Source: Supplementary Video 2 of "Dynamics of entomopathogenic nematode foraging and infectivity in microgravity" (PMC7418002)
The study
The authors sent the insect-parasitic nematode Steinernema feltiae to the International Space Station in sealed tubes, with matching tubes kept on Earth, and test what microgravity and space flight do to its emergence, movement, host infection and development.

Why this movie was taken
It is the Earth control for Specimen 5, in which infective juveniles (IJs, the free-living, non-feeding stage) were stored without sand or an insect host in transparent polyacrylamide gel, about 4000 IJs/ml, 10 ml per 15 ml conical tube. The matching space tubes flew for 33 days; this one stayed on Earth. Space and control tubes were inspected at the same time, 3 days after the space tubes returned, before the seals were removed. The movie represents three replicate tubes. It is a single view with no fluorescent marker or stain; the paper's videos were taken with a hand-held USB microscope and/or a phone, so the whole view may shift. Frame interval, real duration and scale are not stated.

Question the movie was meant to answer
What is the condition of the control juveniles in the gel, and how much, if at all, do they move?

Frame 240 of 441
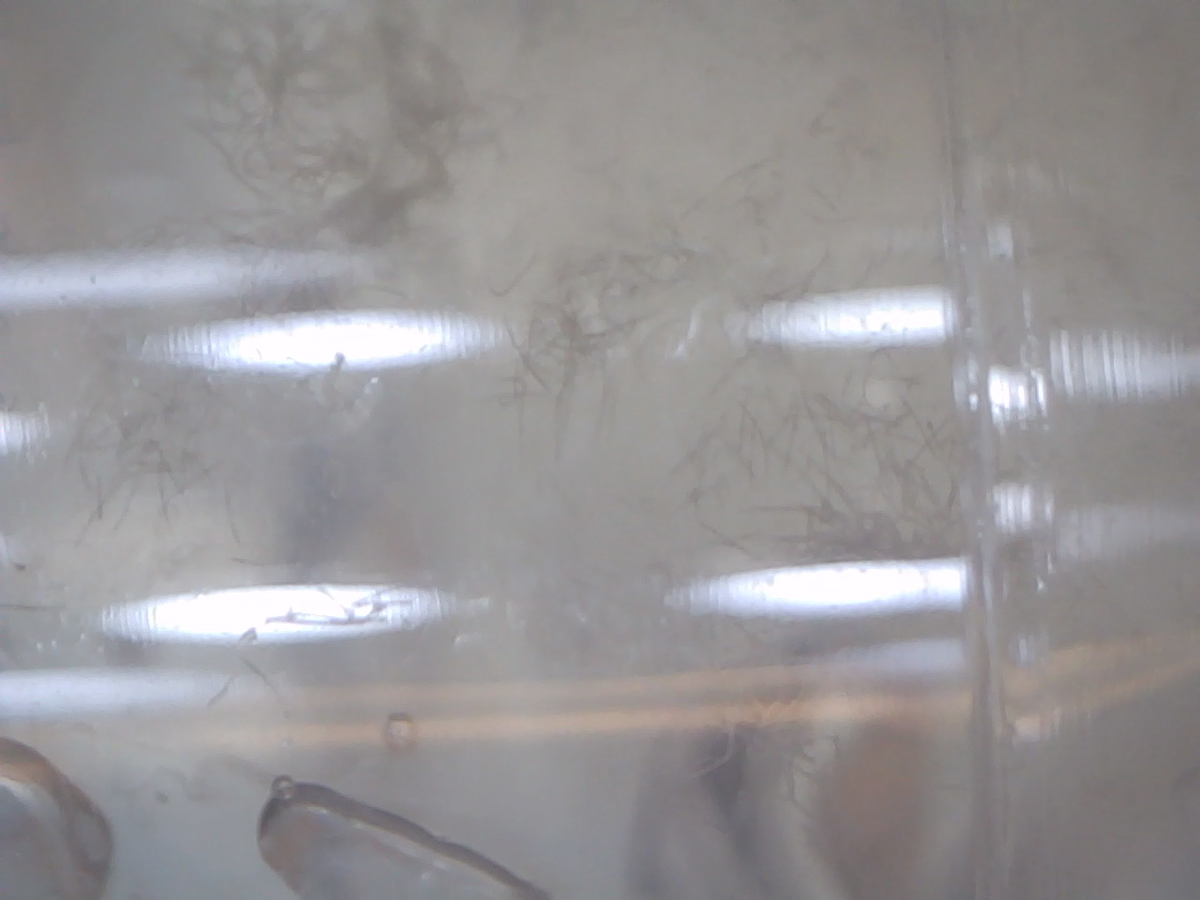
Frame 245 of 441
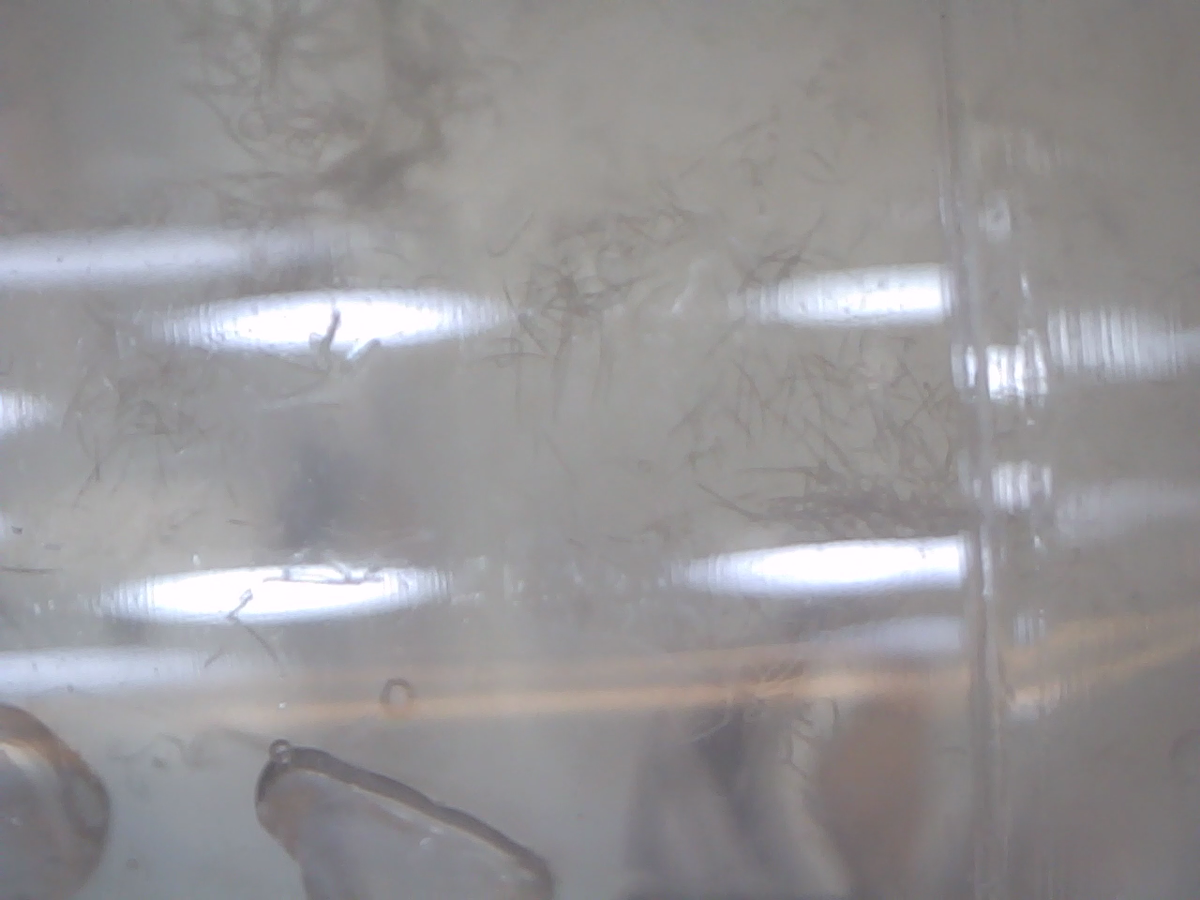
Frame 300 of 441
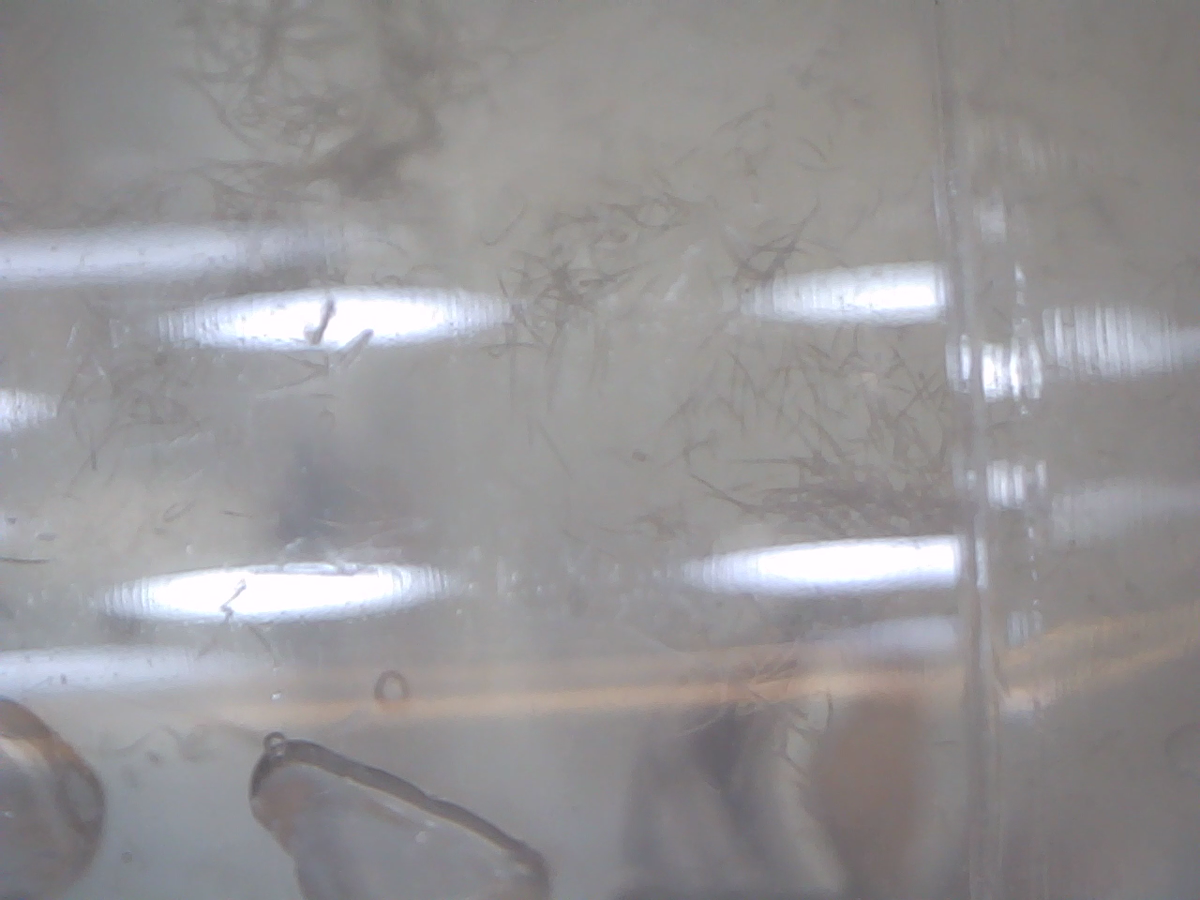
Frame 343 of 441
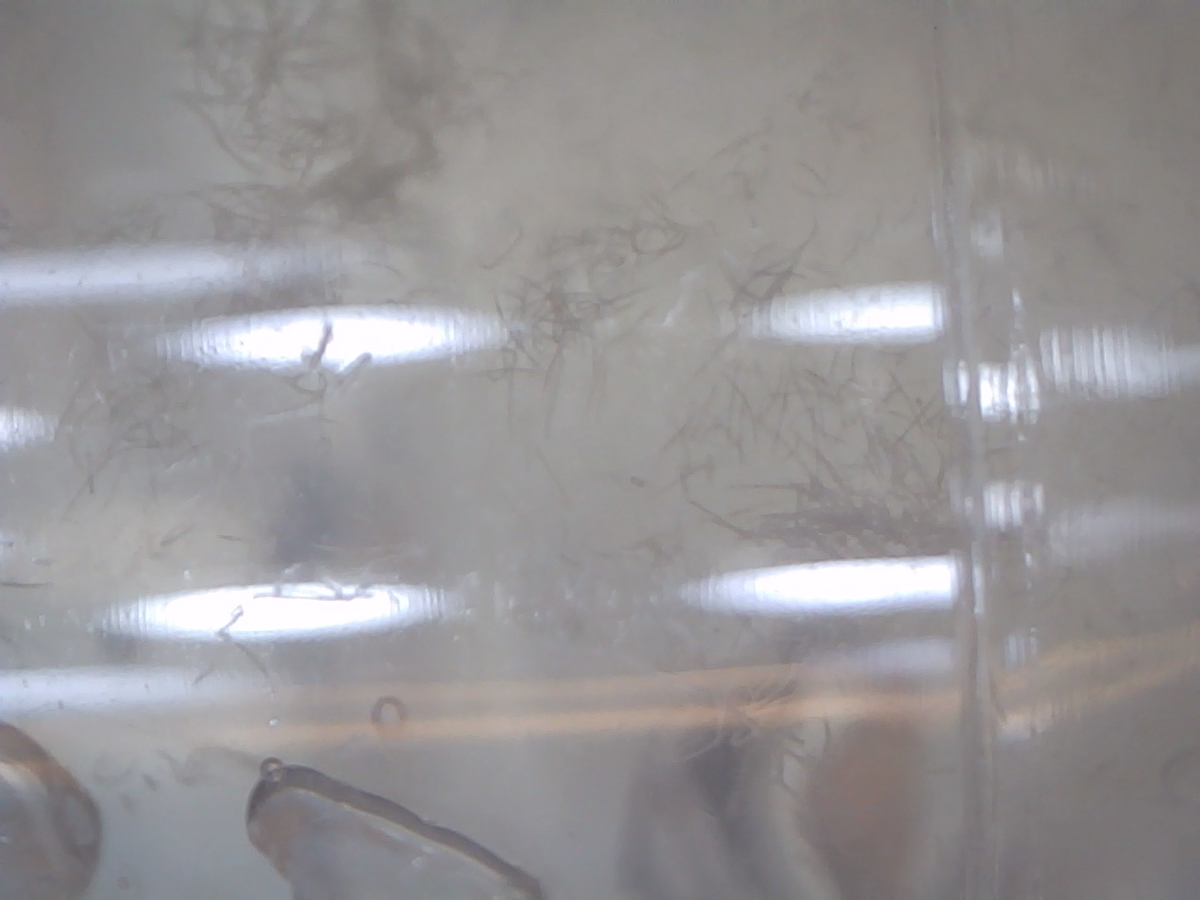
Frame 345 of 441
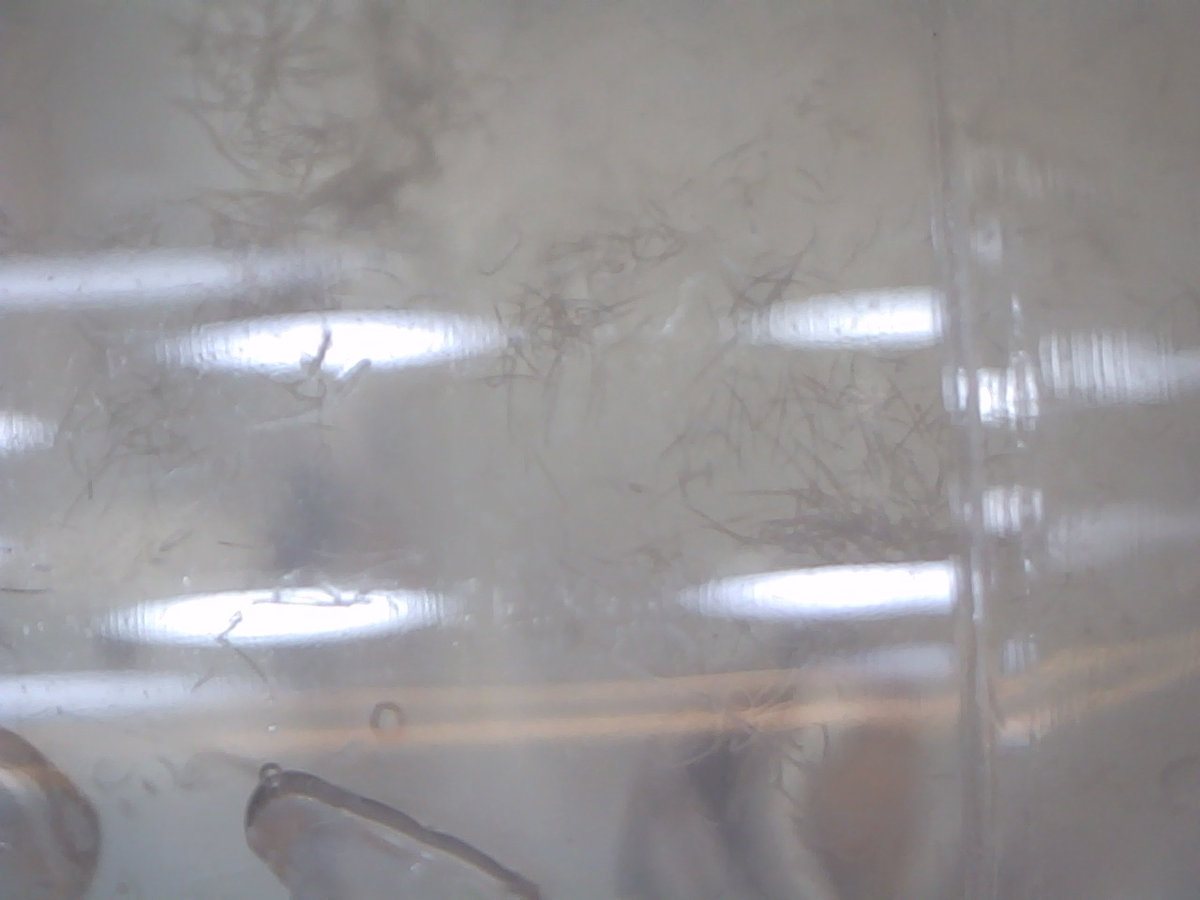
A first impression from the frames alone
A curled, worm-like thread is present late in the movie but absent at the same place in earlier, similar views. Seen: judged by the gap between the small ring-shaped void and the lower reflection, frames 1-38, 239-240 and about 407-441 have similar tube angles. In the first two periods only the tip of the stub and the pale object lie at this place. A small branched or looped thread appears around frames 315-340, becomes an arc by 406 and an almost closed ring by 415-441. Inference: simple exposure by glare should have shown it in the earlier similar views, so a juvenile probably bent or slid into this place. That would be slight displacement as well as flexing in place, and would qualify the notes' statement that worms only flex. Tilt matching is by eye, and a change of focal depth could still contribute.

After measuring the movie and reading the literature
A resting worm slowly curls into a loop
In the Earth-control tube that the paper scores as "resting", one worm-like thread beside the tube wall slowly changes from a faint V into a loop while a wall mark beside it stays still, so at least one resting worm, or a pair lying together, probably flexes a little.

What was not shown comes first. The early and late views the first reader compared (239-240 with 415-441) are not a fair match: at equal tilt index, even the fixed pale wall mark looks different (correlation 0.30-0.31). Of 30 early frames with a tilt-matched late frame, only 4 have a pale mark that agrees well. Pairs of early frames also differ from each other. Net displacement could not be tested because glare hides the ends of the thread.

What remains is one event in one control movie. In the 4 valid pairs (frames 245-248) the thread is the least conserved of three regions in 4 of 4, and clearly so in 3 of 4. The cleaner test is frames 347-398, where the tube is almost still. After registration the thread changes 4.6 times more than noise and the pale mark no more than noise, with flat sharpness. At lag 44 the thread is lowest in 8 of 8 pairs, though by less than 0.1 each, and these pairs overlap. The streak below also changes (2.7 times noise), so the effect is modest. Late frames 4 apart rarely rank the thread lowest (3 of 11), as a null should.

The account also needs correcting. The place was not empty: a V is seen at 242-290, and a V with a tiny loop at 137-140 and 247. The loop is clear by about 300-305, becomes an arc near 404 and a near-ring at 414-441. I read this as a juvenile, or two overlapping ones, flexing in place. I put about 80% on real worm motion; tilt and glare may add to the later shapes.

Centre and top-left clusters also change over 347-398, while the right-hand bristly cluster barely does. Worm tiles in the space movie change more: median correlation over a 46-frame lag is 0.90-0.99 in 4 of 4 control regions. In the space movie, 7 of 8 region-windows lie at 0.85 or below (0.32-0.85), and one, with few tiles, reaches 0.97, like the control. This is one tube each, with unknown frame intervals and different views, so it cannot separate flight from tube or lighting.

The paper scores control worms "Resting" and space worms "Active", and its opened figures and supplements add no motion data. The nearest opened paper reports low movement rather than true quiescence in this species. A slow bend by a living, low-activity worm fits that: ordinary, and of small interest.

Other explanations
1. Tilt, glare or refraction altering the look of an unchanged thread: for, glare hides the spot at about 250-300, the fixed pale mark itself changes look in 26 of 30 matched pairs, and early pairs differ; against, the change within 347-398 and the 4 valid pairs. It may well contribute after frame 400. 9%.
2. Focal depth: against, sharpness is flat over 347-398; no focal series exists, so it is not excluded for other frames. 4%.
3. Passive carriage by gel or liquid, or a push by a neighbour: not tested directly; against, changes are patchy between clusters. 5%.
4. Bubble or drop outline: the bright centre at 408-441 looks lens-like; against, it is continuous with a thread of even width. 2%.
5. Within real worm motion, active sliding into the place: about 20% of the 80%; a thread was already there at 242-250 and no end is tracked.

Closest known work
Nearest opened: PMC7109026 (passages opened). S. feltiae IJs without host-cadaver cues show low rates of movement and dispersal, contrasted with true motionless quiescence in S. carpocapsae. Same: species and low-activity state. Differs: agar dispersal, not posture in gel in a stored tube. PMC7418002 (source, passages opened): same movie, scored resting by eye. PMC12182831 (opened): IJ survival in hydrogel, other species, no posture. PMC7468948 (not opened) and PMC10940270 (not opened): S. feltiae in Pluronic gel and sand. Left as new: only a measured posture change of one thread in this gel control.

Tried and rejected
Registration over 256-307 in the main movie failed as a motion test: shift span 22.7 px and glare and void edges also changed. The fraction of texture changed (control 347: 0.010; space: 0.068-0.080) was set aside because control texture includes wall and glare. My earlier hand-picked pairs (245/398 and 244/403) favoured the claim; the systematic count gave valid controls in only 4 of 30, and 244 with its systematic partner 368 has pale 0.81, so I narrowed the claim. Worm-end tracking was not possible because of glare. A fixed-camera focal series cannot be run. Checks gave no result.

